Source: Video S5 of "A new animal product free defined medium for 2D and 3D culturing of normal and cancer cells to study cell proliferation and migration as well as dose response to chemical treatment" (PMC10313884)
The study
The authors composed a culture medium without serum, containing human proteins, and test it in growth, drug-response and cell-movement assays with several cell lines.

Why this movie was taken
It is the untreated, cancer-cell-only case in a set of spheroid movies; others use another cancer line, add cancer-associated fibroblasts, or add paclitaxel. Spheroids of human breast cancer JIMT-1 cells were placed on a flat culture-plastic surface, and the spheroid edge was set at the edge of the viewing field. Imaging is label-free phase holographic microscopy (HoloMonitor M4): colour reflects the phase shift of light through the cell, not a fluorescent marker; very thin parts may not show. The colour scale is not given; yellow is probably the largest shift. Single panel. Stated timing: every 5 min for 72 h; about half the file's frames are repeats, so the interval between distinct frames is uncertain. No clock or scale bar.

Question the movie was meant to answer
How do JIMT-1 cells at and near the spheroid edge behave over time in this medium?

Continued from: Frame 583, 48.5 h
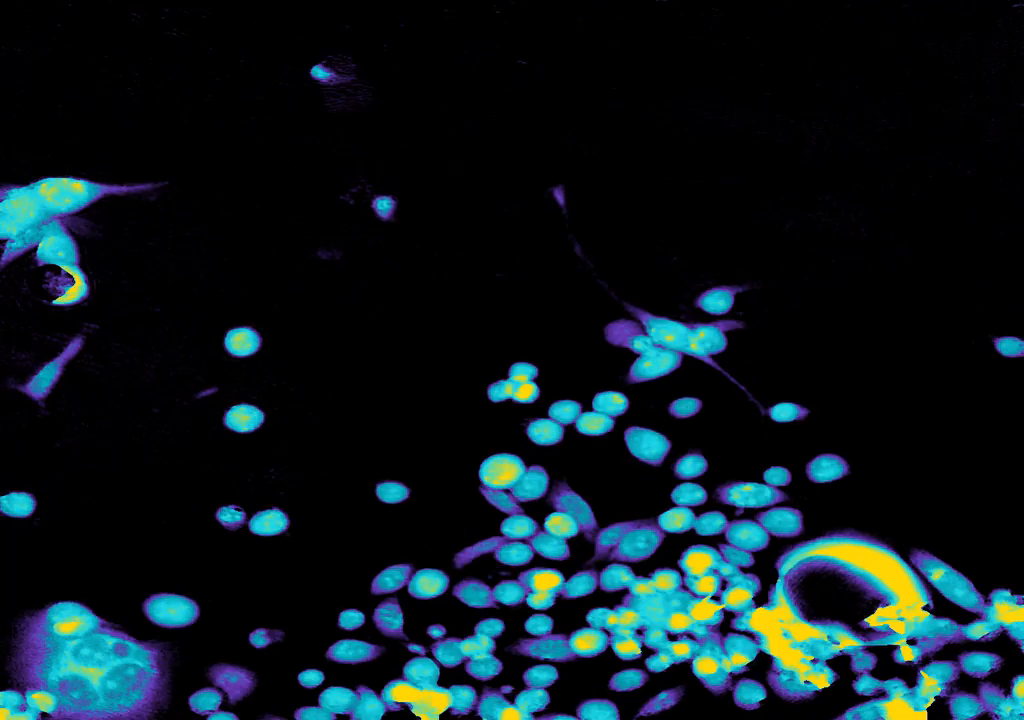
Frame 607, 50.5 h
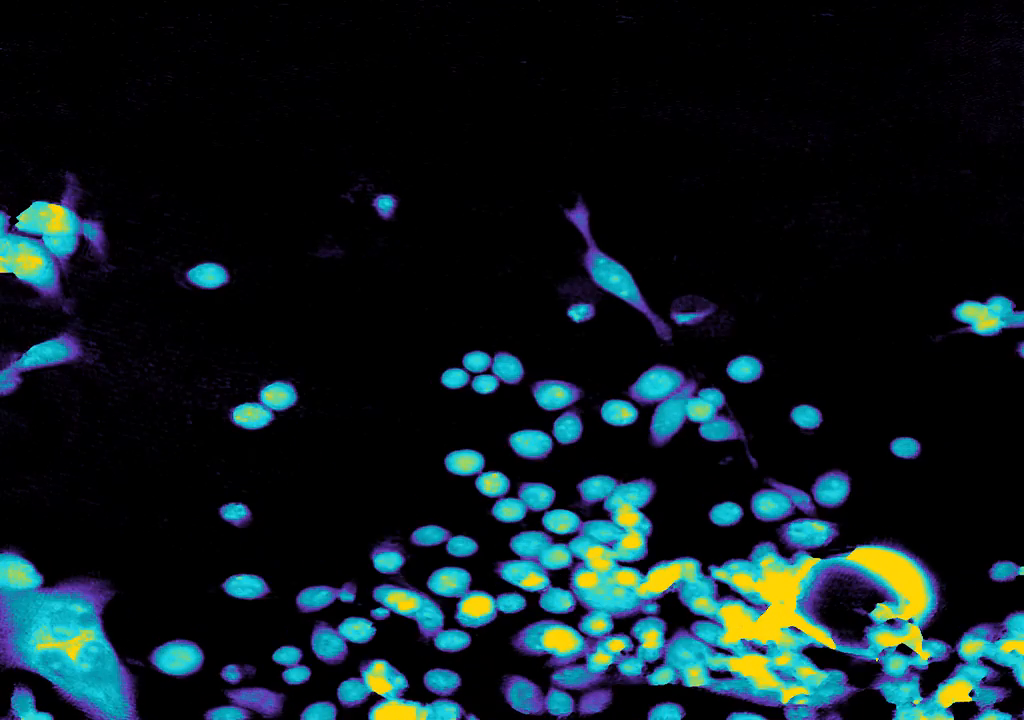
The apex spindle now carries itself outward. From 48.8 h its body slides up the long process while the outer tip stays nearly fixed and the rear thread shortens into a stubby tail. Probably a firm front adhesion lets actomyosin haul the body forward as rear contacts yield, so the stalled extension at 46.2 h was slow preparation, not failure to migrate. Its compact companions drop away and the crowd does not follow, arguing against collective leading.

Growth and loss occur side by side. Beside the crowd's flank, a large, thick, rounded cell splits into two between 49.5 and 49.7 h; the daughters look knobbly at 49.8 h and smooth by 50.2 h. The blebbed cell at the apex has become a small granular remnant with a thin, round disc, almost fixed in place, fitting death with a membrane blister. The travelling fringed body looks alike: it covers about 14 compact-cell diameters in the hour to 49.5 h, then stops and slides back, so a drifting dead cell is likelier than a crawler.

A stacked cluster opens into four cells by 50.2 h, probably by unstacking. The very large flat cell near the spheroid tapers into a polarised form; several nucleus-like ovals show through it, suggesting one multinucleate cell.

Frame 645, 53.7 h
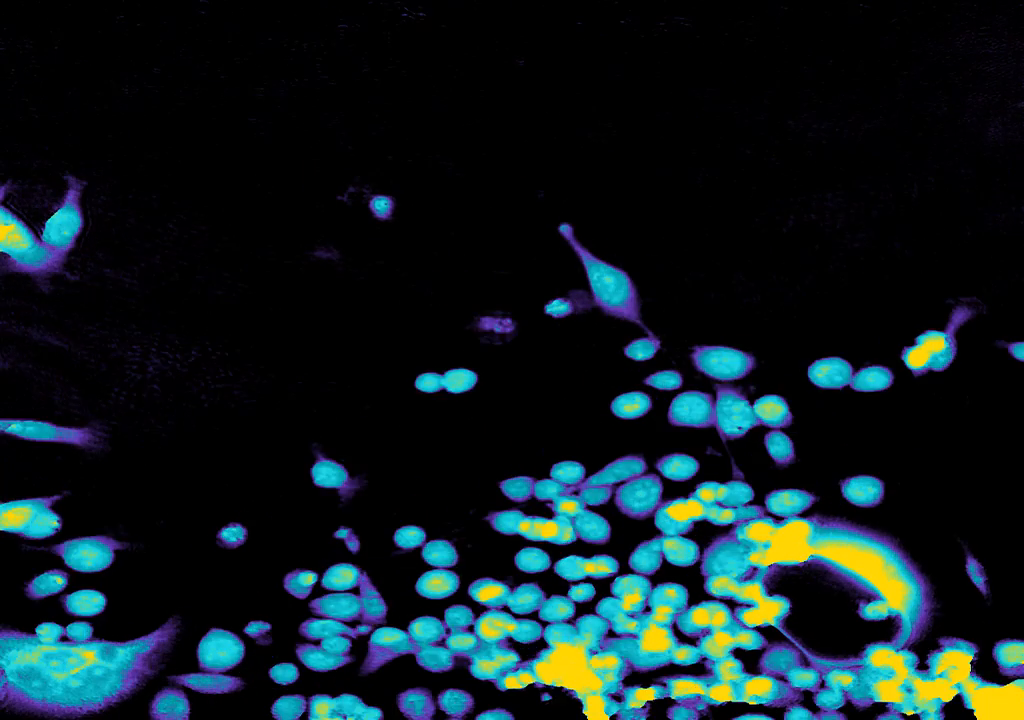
The attached cells keep pulling, yet little ground is won. The apex spindle's haul outward stops: its outer tip shortens and rounds by 52.1 h, then thins out again, while its body barely moves. A beaded thread lies along its track until about 53.2 h, as expected of retraction fibres left by firm rear adhesions, so that advance looks like one step of a stop-start cycle.

Compact cells keep converting. One beside the arc polarises by 51.6 h and by 52.6 h stretches into a long spindle toward the side-border cluster; by 53.7 h it is no longer distinct. Another elongates by 52.6 h and probably moves outward with a trailing tail. The quartet disperses.

The large flat cell near the spheroid shows tension most clearly: its edge bows inward by 52.1 h beside an anchored process, which releases by 53.2 h, and a new taper points toward the crowd.

A small granular body enters at 52.0 h, covers about 14 compact-cell diameters in an hour and slows near the apex. Its heading and speed match those of the fringed body that crossed near 49 h, which favours passive drift of cell debris over crawling. That earlier body also slides off past the apex and is gone by about 52.2 h.

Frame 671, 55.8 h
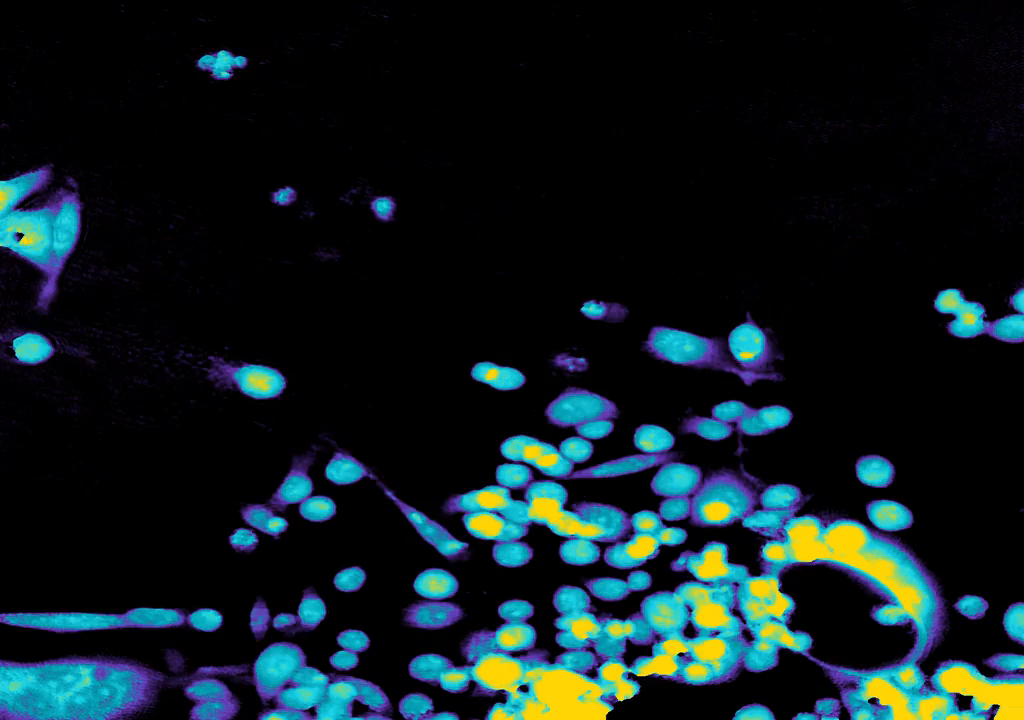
Attached cells now turn round and head back as readily as outward. The apex spindle draws in its outer process by 54.4 h and briefly re-extends it, then from 55.1 h slides back and sideways as its former rear broadens into a front. This fits reversal of actin polarity, so its migration is not simply the outward stop-start cycle I proposed at 53.7 h. A polarised neighbour climbs outward from the arc, leaving a thread behind, and by 55.8 h meets it and looks rounder and thicker.

Another spindle crawls in from the side border, a thin fan ahead and a long tail behind, covering about ten compact-cell diameters to the crowd's flank. Its tail shortens only late, consistent with slow rear release; attraction to the crowd is unproven.

Small lobed bodies crossing the far plastic follow fairly straight, similar tracks without visible lamellae, favouring drifting cell fragments, possibly apoptotic, over crawling. No division is resolved.

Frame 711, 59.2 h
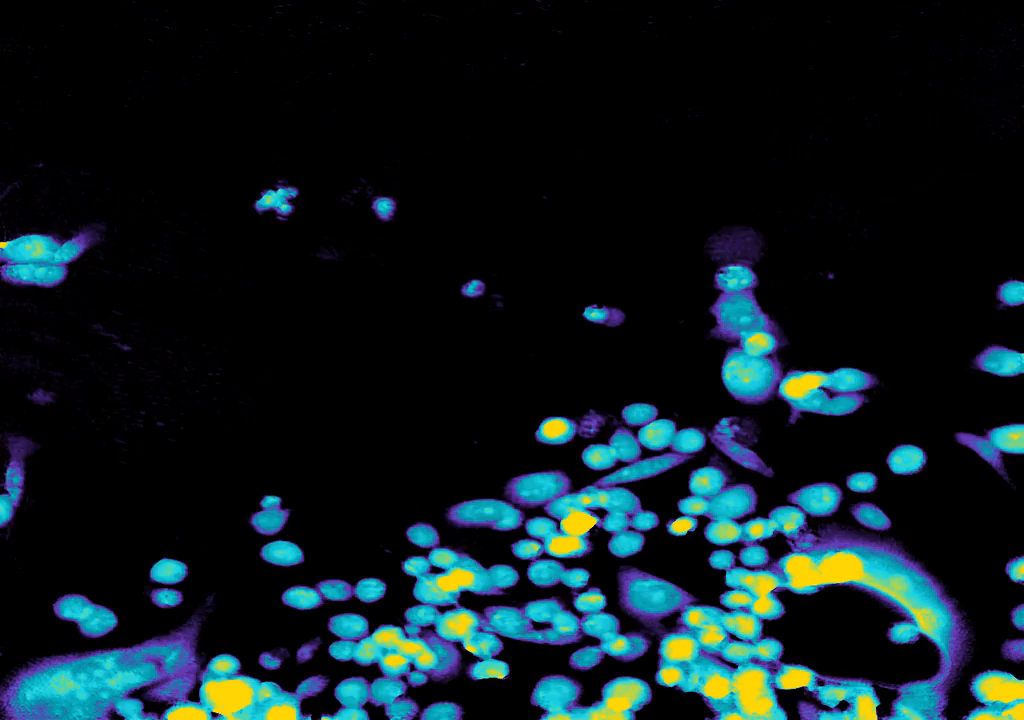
The polarised cell that climbed to the apex spindle is probably dying. It pulls in its processes and becomes a thick sphere by 56.1 h, then turns ragged and shrinks. From about 57.9 h a pale round swelling grows from it, and by 58.9 h a small granular remnant carries a broad, thin disc. This repeats the sequence near the apex at 46.9 to 48.5 h, so it fits a membrane blister after cell death better than a lamella, though no death marker was used.

A flat cell now follows the apex spindle out of the crowd. It travels three to four compact-cell diameters by 58.1 h and then joins the spindle. The very thick spot on it is probably a compact neighbour riding on top: as the spot fades by 58.6 h, a small cell appears at the flat cell's edge. Cell-cell adhesion could hold such a rider on a cell crawling by integrin contacts.

The apex spindle's reversal was brief: it slides inward and puts out several processes by 56.9 h, then turns outward, ending beside the dying cell. My claim that no cells follow was therefore too broad, though separate convergence remains possible. Meanwhile two small bodies on the far plastic largely stop by 56.9 h, consistent with drifting fragments settling.

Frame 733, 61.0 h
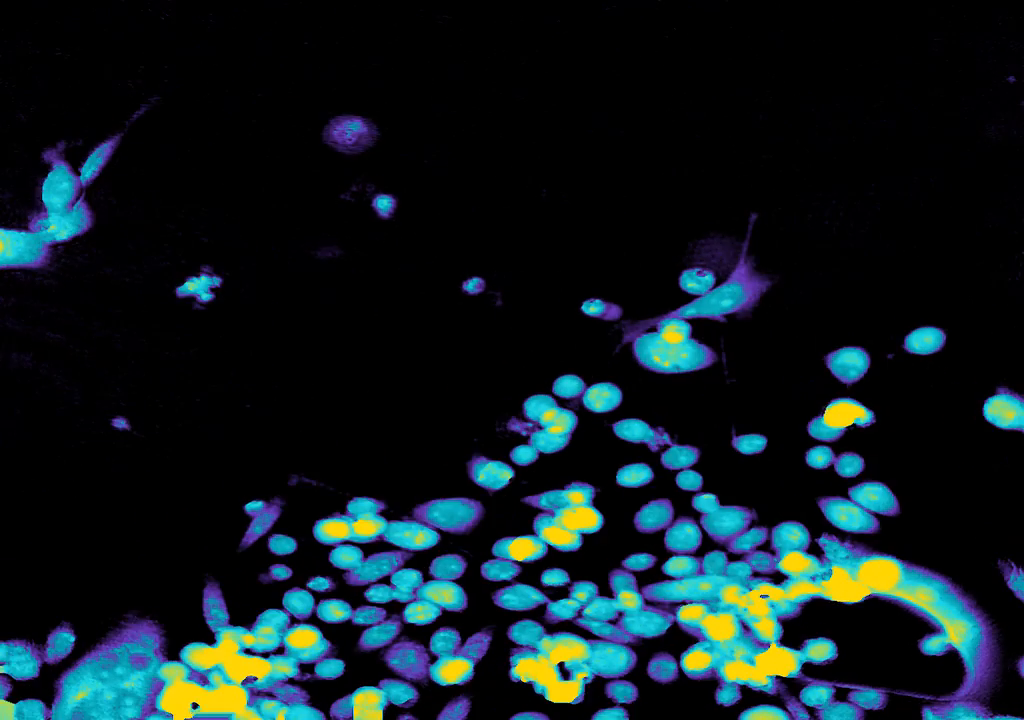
The compact cells at the front now move as a loose row, separating from the crowd and gaining roughly one cell diameter by about 60.4 h, while debris beyond them stays put. Gaps open behind the row, and it later splits, so transient contacts rather than firm collective adhesion probably link these cells.

At the apex, the living cells rearrange around the dead one. The spindle swings crosswise and extends a thin outward process, while its flat partner slides round its flank, leaving a thread behind from 60.4 h. The granular remnant with its thin disc keeps its shape beside them, as a blistered dead cell would. The very thick spot travels at the living pair's junction throughout, strengthening the rider interpretation. At the side border, a cluster stretches outward from 60.1 h and resolves into distinct cells, including a spindle with a long tip, consistent with actin-driven extension.

A lobed body on open plastic curves, reverses and heads back toward the spheroid as its neighbours stay fixed. This weakens the straight-drift picture, although currents acting on an unattached fragment remain possible.

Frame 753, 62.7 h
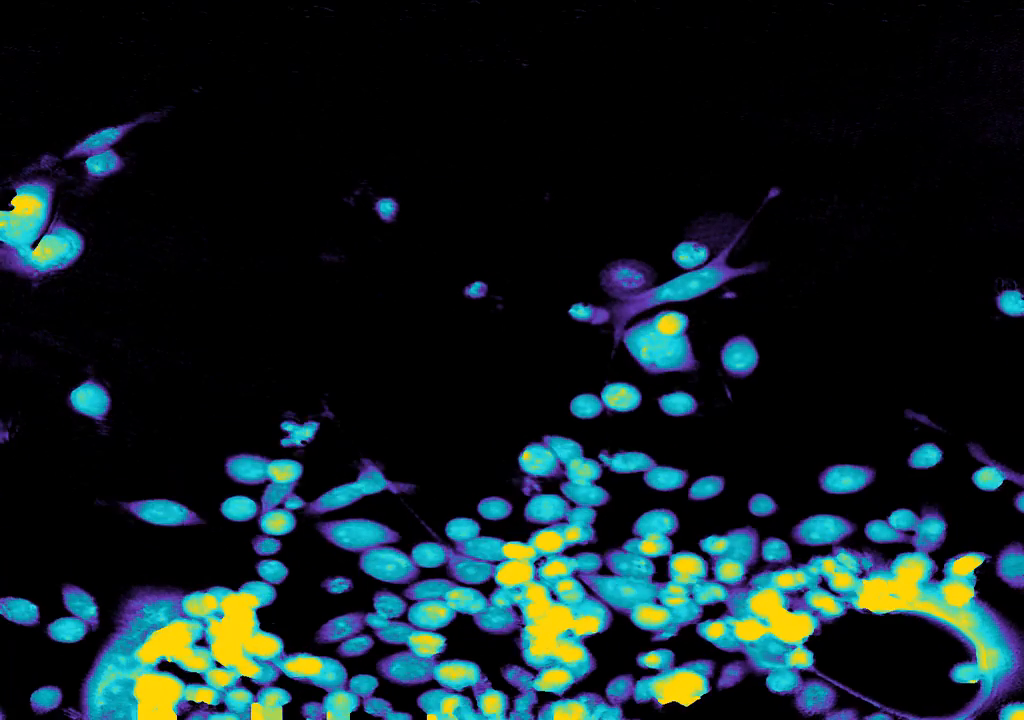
The apex spindle forks its outward end: its thin outer process persists and a second appears beside it by 62.4 h. The body swings to lie nearly in line with them, so actin polarity is probably divided between competing fronts. Its flat partner draws up into a rounder body at 62.4 h and then turns angular, fitting a contraction and renewed pull.

The apex still draws traffic without the crowd advancing. A compact cell moves sideways across the plastic, faster after 62.1 h, and ends beside the pair, while three others detach from the arc below. A thin disc with a granular centre crosses about nine compact-cell diameters by 61.7 h, then stops sharply at the spindle. It moved at about 15 diameters per hour, on nearly the same heading as the fringed and granular bodies near 49 and 52.5 h. Such a shared track and speed point to passive drift of dead-cell remnants, caught by contact or settling, rather than crawling.

At the flank, a compact cell polarises and stretches by 62.4 h. A straight thread there shifts while staying taut, suggesting a suspended tether rather than residue; the lobed body meets its outer end at 62.4 h, perhaps by chance.

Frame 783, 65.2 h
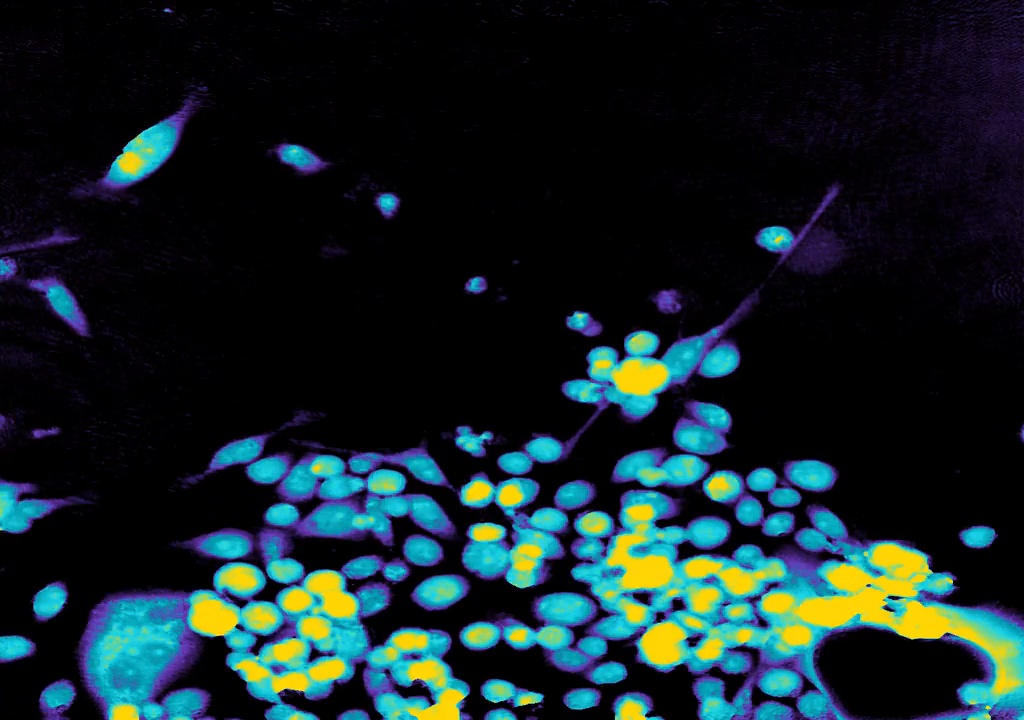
The apex spindle settles the contest between its two fronts: the side branch is gone by 63.1 h, and from 63.9 h the surviving process lengthens into a long, straight arm. Its body meanwhile slides back toward the crowd and a rear process reaches the crowd's edge by 65.2 h, so extension is again uncoupled from haulage, probably with anchors at both ends. Compact cells join its inner side from 63.5 h and form a rosette; the flat partner apparently rounds up in the thick centre, though overlap could add phase. The blistered remnant shifts outward between 63.5 and 64.3 h, then lodges near the arm's tip; it was probably carried by contact with the arm or by drift.

A cluster from the side border crosses plastic as a trio by 63.9 h, then separates. Its thickest member rounds at 64.3 h; a spindle occupies its place by 65.2 h, with no daughters resolved, favouring contraction or overlap over mitosis.

Near the spheroid, compact cells slide off a large flat cell, which loses its strong phase, so stacked riders probably produced it.

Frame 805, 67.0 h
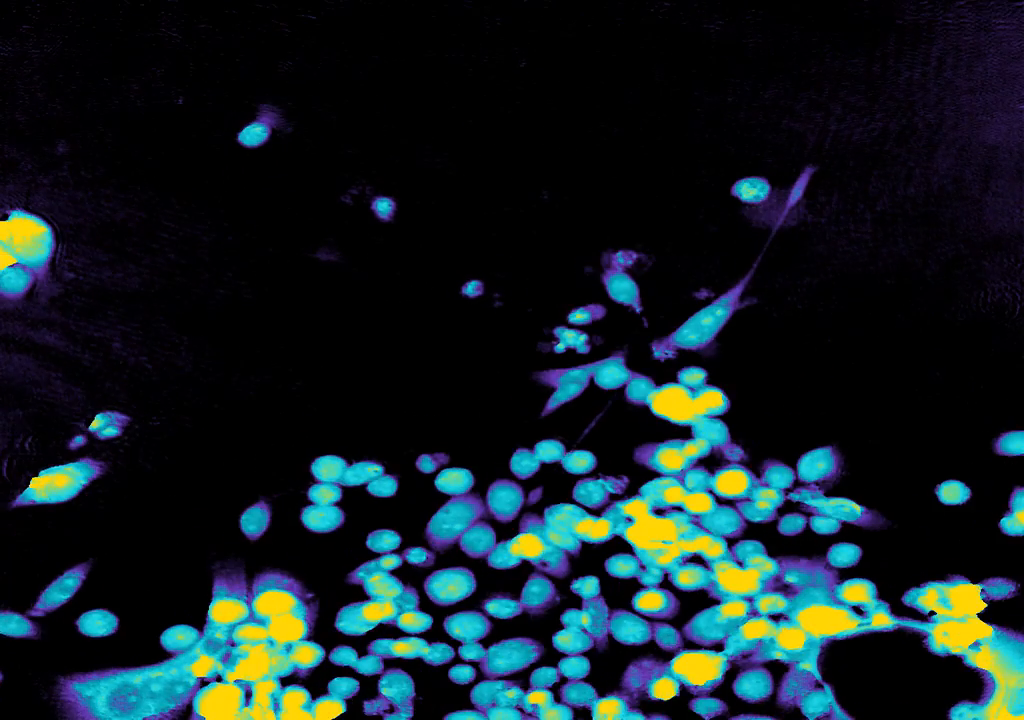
Cells at the apex part company, each hauling itself along a process already laid down. The apex spindle's arm thins to a thread with a swollen tip by 66.1 h; its body then slides outward and leaves the thick compact group by 67.0 h. Its former rear thread stays in place, probably as a retraction fibre. Another cell sends a process from the rosette at 65.5 h beside the disc-bearing remnant that stopped there near 61.7 h, and its body follows by 67.0 h, fitting extension ahead of actomyosin haulage.

The flank thread now looks like a cell's trailing process rather than a standing tether: its spindle crawls along the crowd's edge to the apex by 66.4 h, and the thread disappears after 65.8 h, probably released at the rear. A lobed body travels with it, apparently carried.

At the side border, the large spindle retreats and probably becomes the very thick, smooth sphere present from 66.1 h. Its persistence makes mitotic rounding plausible, but detachment or contraction fits too, and no daughters are resolved.

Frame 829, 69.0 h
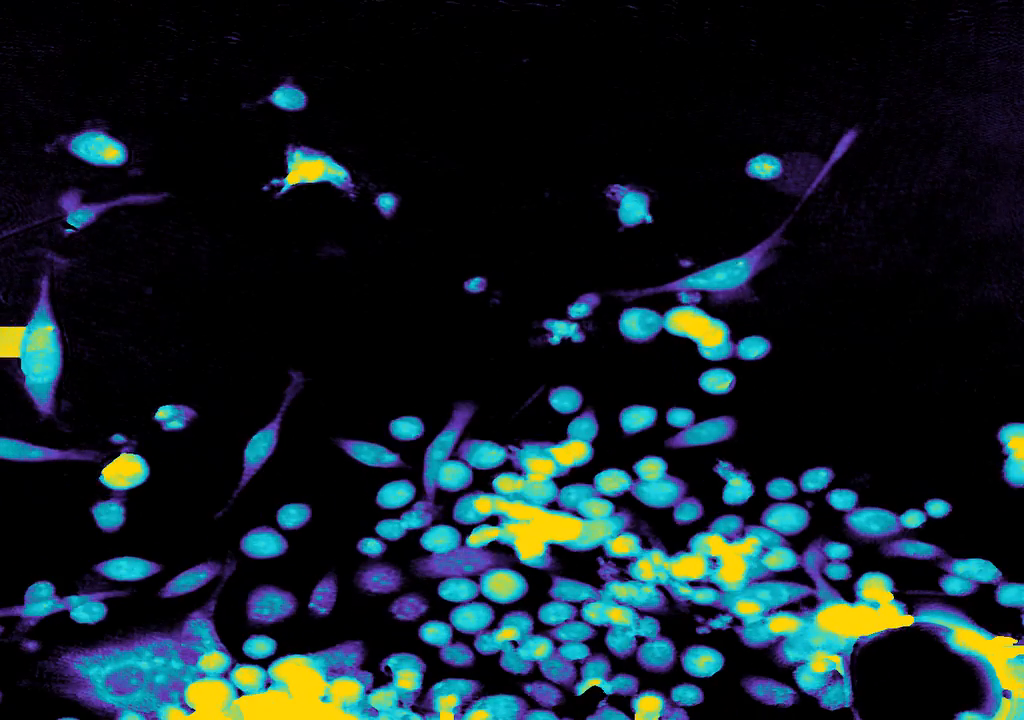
Contraction and re-spreading are reversible here. At the side border, the thick sphere gives way to a polarised spindle at its site by 67.7 h. If they are the same cell, rounding was probably contraction or partial detachment rather than the mitosis I raised at 67.0 h, though part of it lay out of view. Nearby, another thick spindle moves inward and rounds up after 68.0 h, while a compact cell polarises by 68.7 h and is a long spindle by 69.0 h.

A clear division does occur on the opposite flank: a compact cell, single and rounded since at least 67.0 h, pinches at 68.3 h and is two equal daughters by 68.5 h. Late in the movie, cells near the front still both migrate and divide.

The apex spindle now advances its outer tip and body together by about one compact-cell diameter while stretching a new process sideways, so extension and haulage are better coupled than before. The thick compact group leaves the crowd after 68.0 h and lies just behind it by 68.7 h; a flatter cell beside the group at 68.3 h could be carrying it.

A thick, ragged body enters from the far corner at 68.3 h and crosses several diameters within 40 minutes; a drifting or dying cell and a contracted crawler both fit.

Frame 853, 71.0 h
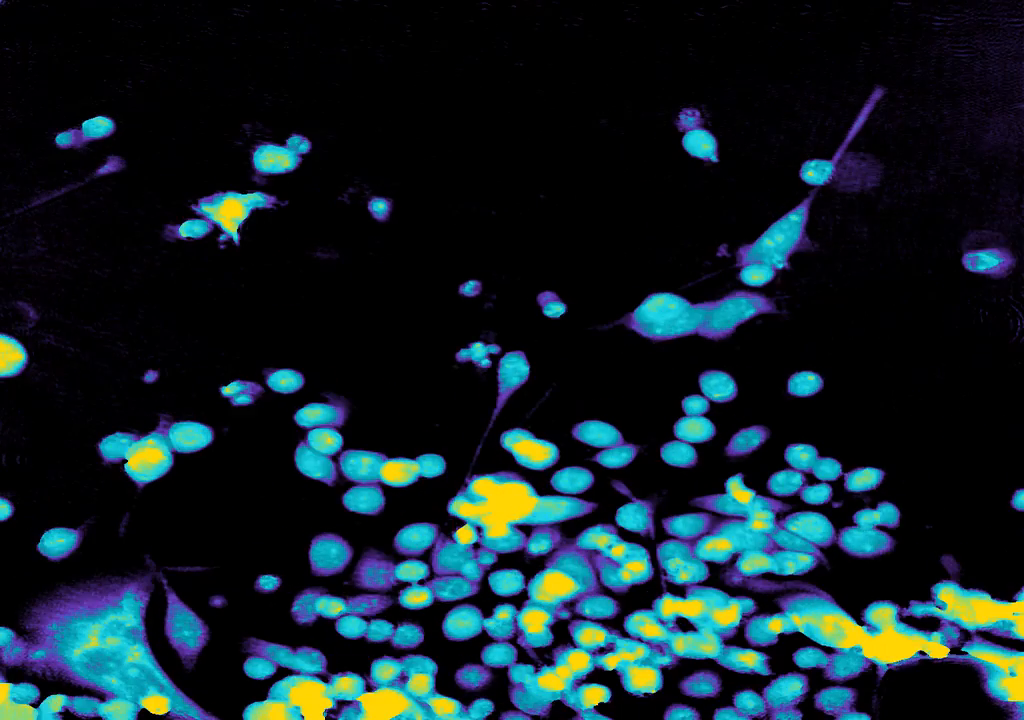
The cells at the apex trade thickness for attachment. The thick compact group flattens between 69.3 and 69.7 h, losing its very strong phase, and by 70.7 h has become two elongated, touching cells. Unstacking and integrin-based spreading are likelier than division, as no furrowing cell is seen there. The apex spindle advances body and tip outward, while its rear process thins to a thread.

Another spindle crawls out of the crowd with a broad front and a long tail, meeting the group by 70.0 h. It stays in contact until about 70.7 h, but by 71.0 h its front has collapsed into a teardrop as the group shifts away. Its taut tail still reaches the crowd, suggesting weak contact at the front but firm rear adhesion.

Shape switching can be fast: a compact cell on open plastic becomes a spindle by 70.3 h and is compact again by 70.7 h. The ragged body slows and repeatedly redraws its pointed corners, favouring an attached, contractile cell over the drifting one I allowed at 69.0 h.

